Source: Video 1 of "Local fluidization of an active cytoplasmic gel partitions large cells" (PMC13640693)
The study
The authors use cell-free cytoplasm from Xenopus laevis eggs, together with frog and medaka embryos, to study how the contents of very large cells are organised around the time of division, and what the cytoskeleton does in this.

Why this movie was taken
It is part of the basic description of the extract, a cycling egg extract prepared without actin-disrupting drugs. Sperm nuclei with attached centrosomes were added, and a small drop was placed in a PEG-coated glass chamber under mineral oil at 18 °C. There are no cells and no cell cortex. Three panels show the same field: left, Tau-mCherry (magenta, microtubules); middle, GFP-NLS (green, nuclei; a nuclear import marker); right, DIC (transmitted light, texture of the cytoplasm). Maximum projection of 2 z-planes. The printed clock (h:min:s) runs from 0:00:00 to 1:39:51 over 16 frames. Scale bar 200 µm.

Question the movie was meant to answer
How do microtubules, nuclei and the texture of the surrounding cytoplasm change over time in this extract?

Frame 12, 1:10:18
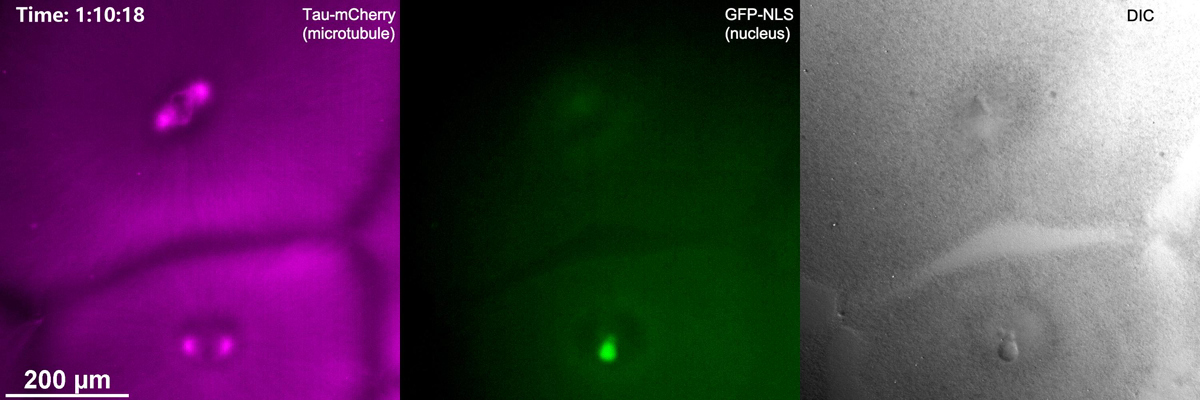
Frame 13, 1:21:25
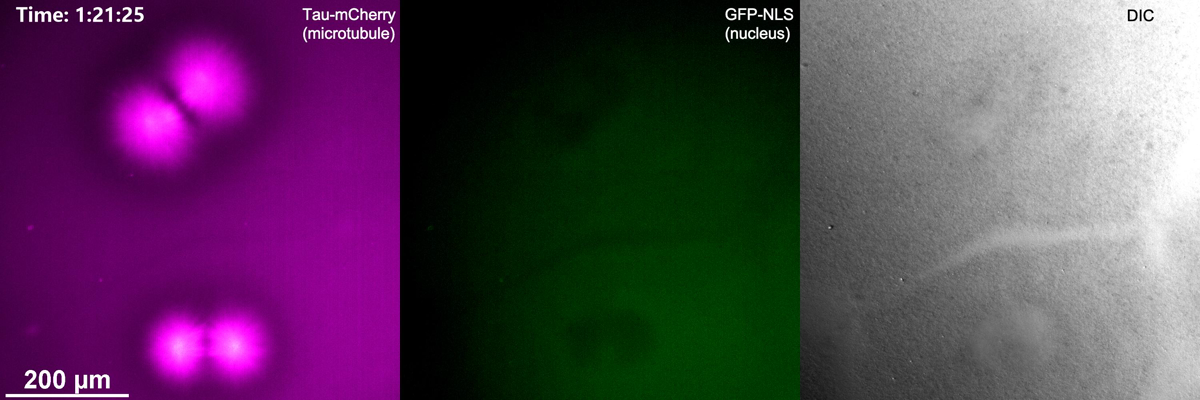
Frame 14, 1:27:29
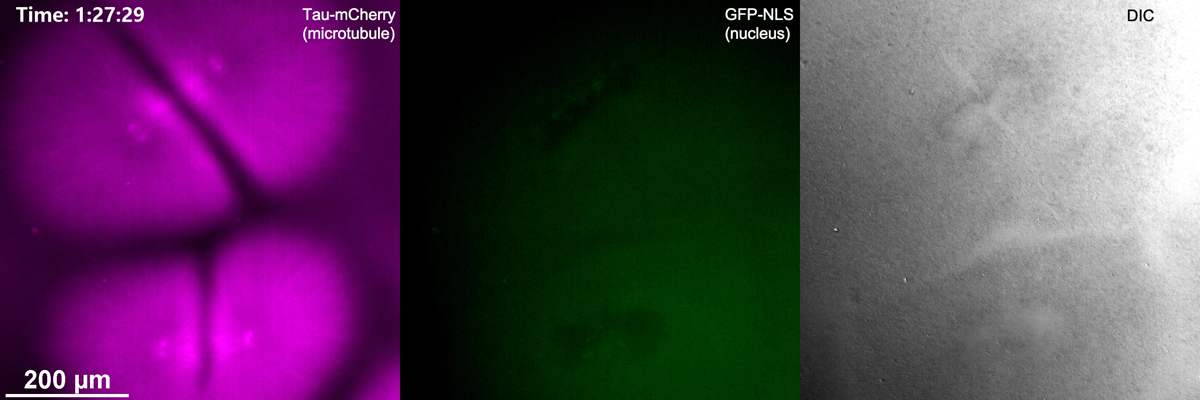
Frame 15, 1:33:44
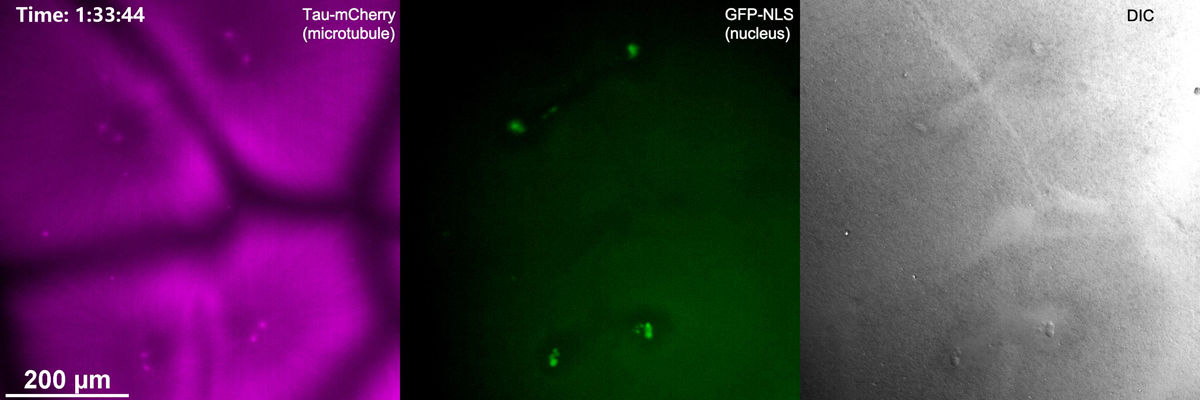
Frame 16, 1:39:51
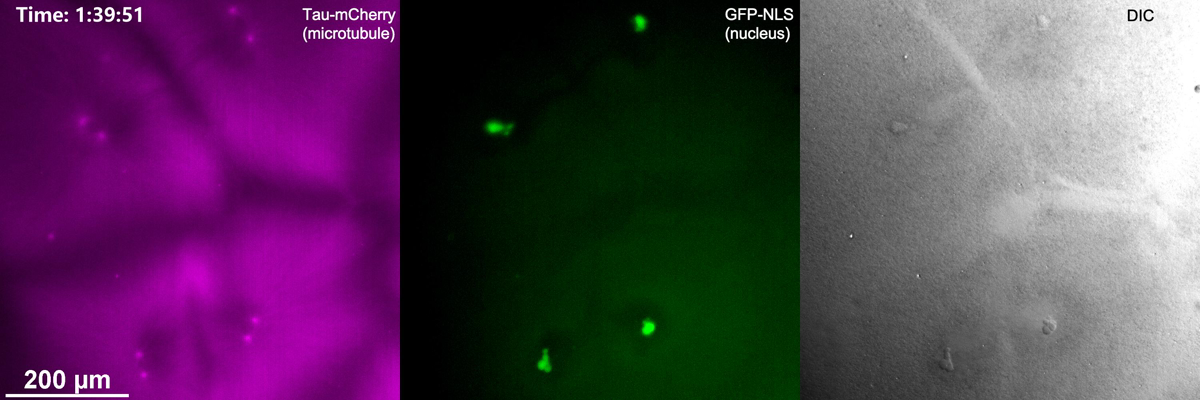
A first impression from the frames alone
One of two sister borders decays in interphase, and its centrosome pairs stop separating. Seen: both midplanes are sharp in frame 14. By frames 15-16 the lower one loses most of its microtubule gap, starting next to the inter-unit border, and gains a dense microtubule patch, while the upper one persists and develops a smooth DIC streak. The lower centrosome pairs then stall while the upper pairs move apart by about 47 µm. The lower asters had started closer together and were still bridged in frame 13. Known: aster borders in cycling extracts can be invaded through autocatalytic nucleation. Inference: close initial spacing or a late, incomplete midplane may predispose a border to fail, and losing it may weaken outward pulling.

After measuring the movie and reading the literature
Microtubules refill part of one sister border
In frog-egg cytoplasm, microtubules grew back across half of one border between two newly separated units, but other films from the same study show that such refilling is common and does not by itself stop the units moving apart.

After each division in egg extract, sister microtubule asters leave a dark line between them and their centrosome pairs move apart. The first reader saw one of two such borders decay and proposed that its loss weakened outward pulling.

What is seen, in 1 of 2 borders: between frames 14 and 16 the lower border loses its microtubule gap over the half beside the inter-unit border, where a bright patch appears, while the upper border fades but keeps a gap. The lower centrosome pairs stall at about 190 µm while the upper ones go from 251 to 299 µm. What goes against a simple loss: the other half keeps a weak gap; a DIC streak grows there too (2, 7, 11 %); and a tilt-tolerant search finds a shallow dip to the right of the patch, which might be the border displaced. The lower unit is also behind in the cell cycle, so its close, bridged asters may simply be younger.

The causal claim fails the test available. In two other actin-intact movies, 4 of 4 measured borders lose the EB1 gap at the pair axis, yet separation continues: 93 to 372 µm in one, 276 to 585 and 219 to 465 µm in two others; the fourth, with a bright streak across its border, reached 375 µm before a slight return just before mitosis. All three of these pairs whose next mitosis is in view formed separate spindles. Conversely, 2 of 2 measured pairs in the 4-hour movie plateau with a gap kept at the axis. Gap loss and stalling can each occur without the other.

The best reading is therefore ordinary refilling of a sister border by microtubules in interphase, unusually early at this border. Invasion between unequal asters is a known route (PMC12979205), and the right lower aster has 1.6-1.8 times the signal of the left; but the illumination gradient, the 1.16 ratio one frame earlier and the side of the dip weaken that mechanism. Plus-end direction, CPC and depth are not available for this field.

The source text and legends I read do not discuss refilling, but its movies show it. In the INCENP movie the microtubule gap disappears while INCENP and mitochondrial clearing increase; in the vesicle movie the cleared strips persist or widen. So the lasting border seems to be the cleared, CPC-marked zone rather than the microtubule gap, with the caveats that EB1 dims and F-actin's gap fades too. Figure images could not be opened. What remains new is a timing difference between two neighbouring borders, n = 1.

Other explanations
1. Displaced or tilted border in a 2-plane projection (about 20 %). FOR: the dip at x=228-237 in frame 16, the oblique remaining gap. AGAINST: the patch lies on the old gap; the DIC streak stays at x=205. Not excluded.
2. Fading contrast alone (about 10 %). FOR: upper and first-division borders fade by a third or more. AGAINST: local bright patch.
3. Spill from the inter-unit junction (about 5 %). FOR: loss begins beside it. AGAINST: the inter-unit gap stays dark.
Mass-driven invasion by the heavier right aster is a possible mechanism inside the best reading. FOR: 1.6-1.8 signal ratio. AGAINST: left-right brightness gradient, ratio only 1.16 in frame 13, and the new dip lies on the right, opposite to what right-into-left invasion predicts.
Cell-cycle lag explains the close start, not the refilling.
STALL: opposing cytoplasmic flow (FOR: debris moving toward the lower midplane; AGAINST: the left pair still moved outward against it in frames 14-15), or an ordinary plateau (FOR: 2 of 2 media-3.avi pairs). Causes untested.

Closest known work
PMC12979205 (opened): aster borders are unstable; unequal asters invade within minutes; some invasions occur in cycling extract; fusion is accompanied by CPC disassembly at the interface. SAME: a formed border refilled within minutes. DIFFERS: theirs is mainly arrested or slowed extract and ends in fusion; here only part of one sister border, with a lasting cleared strip.
PMC13640693 (source, opened): its movies already show gap loss with lasting CPC and organelle clearing; Collapse is described for lost F-actin.
PMC7759381 (opened at passages): MTOC separation speed depends on initial distance, and AURKB inhibition blocks movement. DIFFERS: bead asters, no spontaneous border decay.
PMC5207775, PMC12516129 (abstracts only): related aster biology, not this event.
LEFT AS NEW: only the difference in timing between two neighbouring borders, n = 1.

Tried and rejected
Border loss causes the stall: rejected as a general rule (4 of 4 borders lost the gap while separation went on; 2 of 2 pairs stalled with a gap). 'Only the upper border gets a DIC streak': rejected. Close initial spacing as predisposing: confounded by cell-cycle lag, n = 1. Frame duplication and whole-field drift: rejected. Heavier right aster invades left: weakened. Later cycles of media-3.avi: too faint and crowded to survey. Pair positions in checks were seeded by eye; fixed windows near the midplane can miss a strongly displaced gap.

